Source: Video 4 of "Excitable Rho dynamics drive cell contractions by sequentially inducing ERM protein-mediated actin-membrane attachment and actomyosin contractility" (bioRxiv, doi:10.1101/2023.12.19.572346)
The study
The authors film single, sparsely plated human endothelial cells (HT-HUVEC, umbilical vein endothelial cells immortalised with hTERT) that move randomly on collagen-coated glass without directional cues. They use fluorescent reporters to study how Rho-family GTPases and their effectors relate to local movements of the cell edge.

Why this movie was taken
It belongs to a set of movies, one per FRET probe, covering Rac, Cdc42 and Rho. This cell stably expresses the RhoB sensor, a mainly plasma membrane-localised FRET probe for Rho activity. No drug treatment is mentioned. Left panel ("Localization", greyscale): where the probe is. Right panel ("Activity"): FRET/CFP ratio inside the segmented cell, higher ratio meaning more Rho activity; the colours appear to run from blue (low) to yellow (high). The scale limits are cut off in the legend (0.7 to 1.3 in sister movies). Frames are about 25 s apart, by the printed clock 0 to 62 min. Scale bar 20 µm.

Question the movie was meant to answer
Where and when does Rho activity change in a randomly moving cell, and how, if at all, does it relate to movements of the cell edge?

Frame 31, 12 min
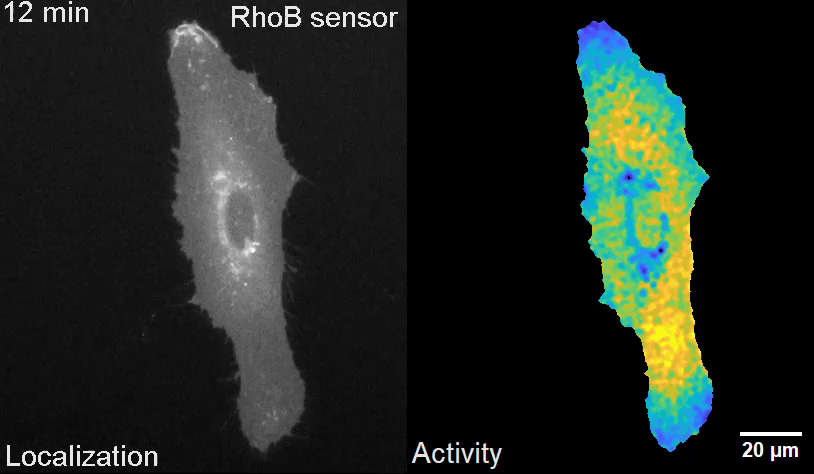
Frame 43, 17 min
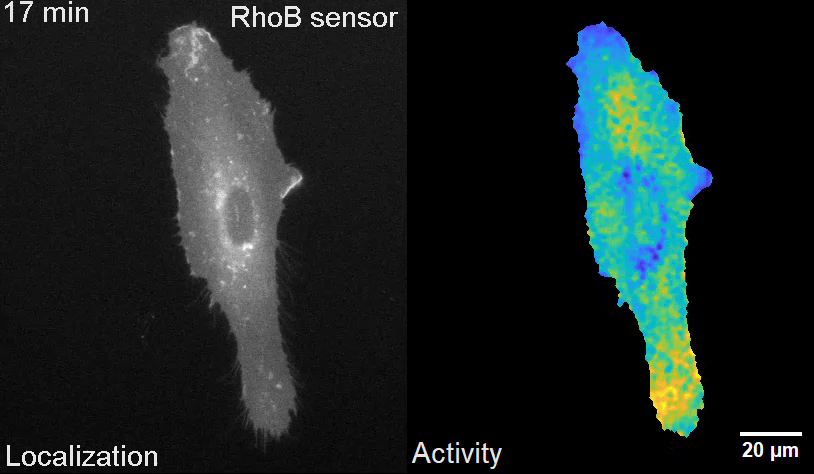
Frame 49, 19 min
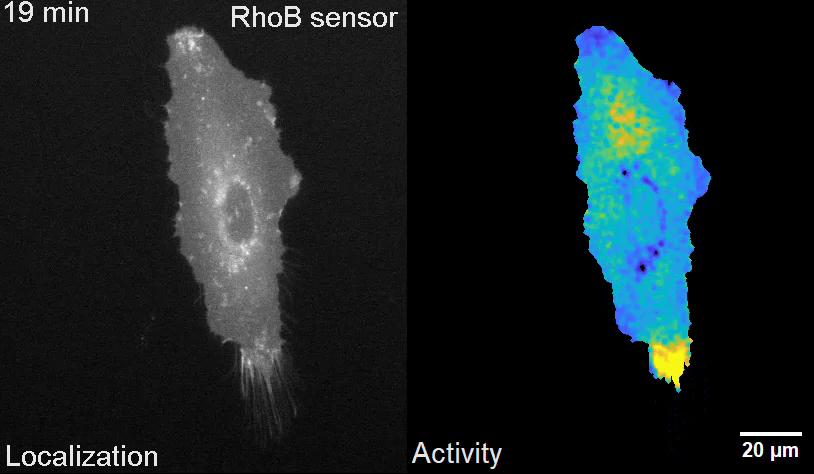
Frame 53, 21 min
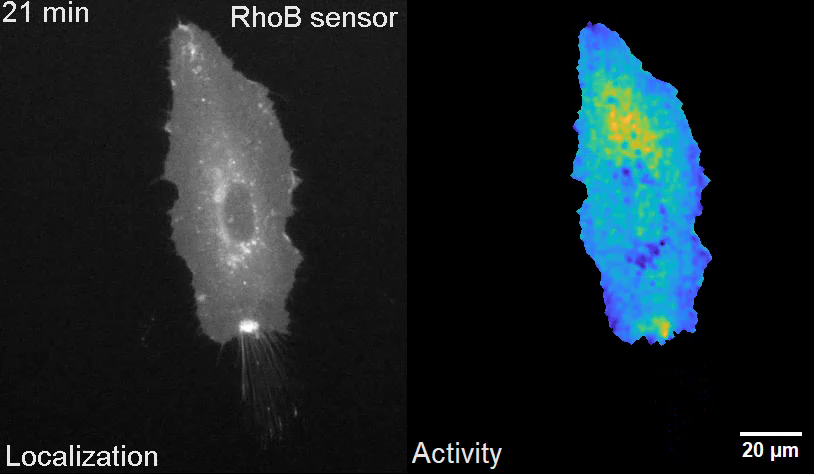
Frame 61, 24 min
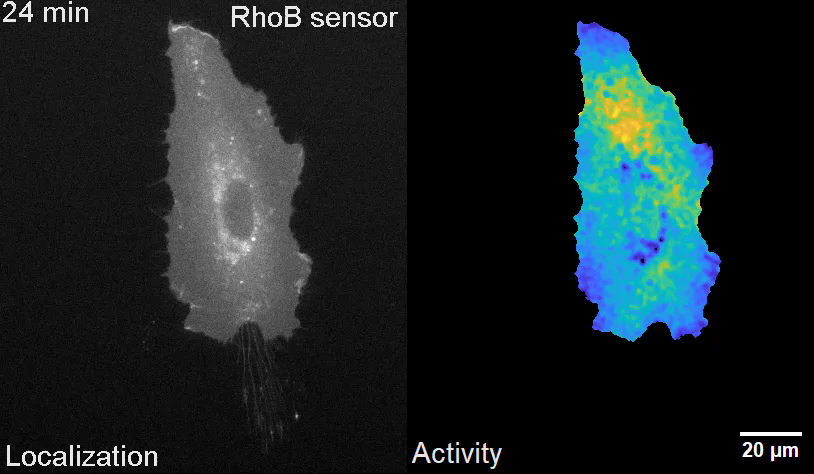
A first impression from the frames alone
Cell-wide Rho activity rises and falls in slow pulses about 20 min apart, opposite to cell area. Seen: the whole body, not only the moving edges, is low at about 5-7 min, high at 10-14, low at 17-24, high around 26-34, low at 38-45, high at 49-56 and low again by 60-62. Successive highs are therefore roughly 20 min apart. My measurement in the notes gave about -0.8 between mean Rho and area change over three rounds. Later recoveries exclude simple bleaching. Established: Rho and myosin can pulse through positive feedback and delayed inhibition, but usually with periods of tens of seconds to a few minutes. Inference: a slower cell-wide loop, perhaps through membrane tension, adhesion or calcium, may set the overall level while local zones decide which edge moves. Only about three cycles in one cell are available, so periodicity is not proven.

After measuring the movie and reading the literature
One cell's Rho level swings body-wide
In 1 of 3 endothelial cells measured with the same probe, the contraction switch Rho rose and fell across nearly the whole body about three times in an hour, high while the cell was shrinking and low while it was spreading; the other two cells did not do this, and a regular 20-minute rhythm is not shown.

Rho is the switch that makes a cell edge contract. The first reader saw that in Video 4 not only moving edges but the whole body turns high and low, roughly every 20 minutes, in step with spreading and shrinking.

First, what speaks against a general claim. The cell-wide swing appears in 1 of 3 cells with this probe and in 0 of 4 other ratio movies, including a cell the authors chose as oscillatory. There are three pulses, the middle one weak; a spectral test for a rhythm is suggestive, an autocorrelation test is not (p about 0.3). A sensor-dead control, raw channels and longer films were not available.

In this one cell the swing is there. Decoded from colour, mean activity peaks at about 13, 32 and 52 min, with troughs near 6, 22 and 42 min, a change of about 15% in ratio if the scale is 0.7-1.3. It is high while the cell loses area and low while it gains area (r = -0.80). It is not opposite to area itself (r = +0.27), so the title needs correcting.

It is also cell-wide. The core that the cell never leaves, the region over the nucleus and four interior quadrants swing together. One shared signal holds 78% of interior variance over eight sectors, and the interior leads the rim by about 2.5 min. The link to area change is nevertheless stronger at the rim (-0.90) than inside (-0.53), and few edge windows retract fast during the first pulse. Focus, thickness, intensity and loss of low-Rho lamella do not explain the swing. Total left-panel brightness rises with the ratio, as energy transfer predicts if that panel is the FRET channel; a pH effect on the acceptor would look alike and is not excluded.

A global level and local zones do coexist here: edge Rho still opposes edge motion after each frame's mean is removed (-0.45). Whether Rho causes the shrinkage, and any tension, adhesion or calcium loop, is untested.

The source paper plots this same cell: my rebuilt edge maps match Fig. 2c. The rim part can be seen there; interior, mean and area are not shown in the figures I opened (Figs 1-3, Supplementary Fig. 1). The text reports local pulses, interior-to-edge spread and waves. The nearest other papers describe local contraction pulses or travelling waves.

Verdict: a real, probably biological, single-cell event on a known theme. The deciding step is to measure interior-mean Rho and area in the authors' existing RhoB cells and in sensor-dead controls, over several hours.

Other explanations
1. Chance clustering or mechanical coupling of ordinary local retraction pulses (for example the tail release near 20 min), no global clock. For: 4 of 4 other cells fluctuate less and are not synchronous; the periodicity test is equivocal; the authors' Rho is excitable. Against: interior and nuclear region swing together before the rim. About 45% as the reason for the three-pulse timing.
2. Composition: spreading adds low-Rho lamella and lowers the mean. Against: fixed core swings by 0.25. Under 5% as the main cause, though it contributes.
3. Thickness, focus or background. Against: intensity follows area (r = -0.98) but the ratio does not follow intensity (-0.12) and is out of phase with area. For: r = 0.43 with background level. Under 5%.
4. Imprint of the bleach-correction curve. The ratio was divided by a population curve. Against: other movies do not share the time course (r = -0.36 to 0.27), though they may be from other sessions. Under 5%.
5. pH or chloride change in the acceptor. It could raise YFP-FRET and ratio together, so the intensity test does not exclude it. A sensor-dead RhoB probe exists, but I have seen no trace from it. About 10%.
6. Outside stimulus, medium or temperature drift. No treatment is mentioned; not testable from one cell.

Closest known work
Nearest, opened: PMC11378911 (source, published; passages read): same cell type and probe, local pulsatile Rho with retraction, interior-to-edge spread. Left as new: the synchronous interior and whole-cell swing and its phase with net area change, in 1 cell.
PMC7710677 (passages read): Rho/GEF-H1/myosin contraction pulses in adherent U2OS cells, timescale of minutes, local; not tied to spread area in the passages read.
PMC7380942 (passages read): RhoA/Rac1 oscillations at the front and waves to the rear in migrating cells; cell-scale recurrence, but travelling and in polarised cells.
PMC2603592 (passages read): cell-wide mean RhoA FRET in HeLa, but a slow response to EGF, no spontaneous swings.
PMC8942371 and PMC4766498 (openings only): Rho/Rac timing at local protrusions and retractions.
PMC11966648 (opening only): theory allowing oscillation of the well-mixed Rho-GEF-H1-myosin system.
Eight searches showed no report of spontaneous cell-wide Rho swings of about 20 min in an adherent cell; they cover only open titles and abstracts.

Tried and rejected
Opposition to area itself (r = +0.27, rejected). Composition, focus, thickness, intensity, saturation and duplicate-frame artefacts. Shared bleach-curve imprint. Repeat in other RhoB, RhoA and Rac cells (0 of 4). Autocorrelation as proof of period: null not rejected. Ezrin ratio in Video 14: no pulses found. A search aimed at the earlier local-pulse paper (Graessl 2017, cited within PMC7710677) did not return it.

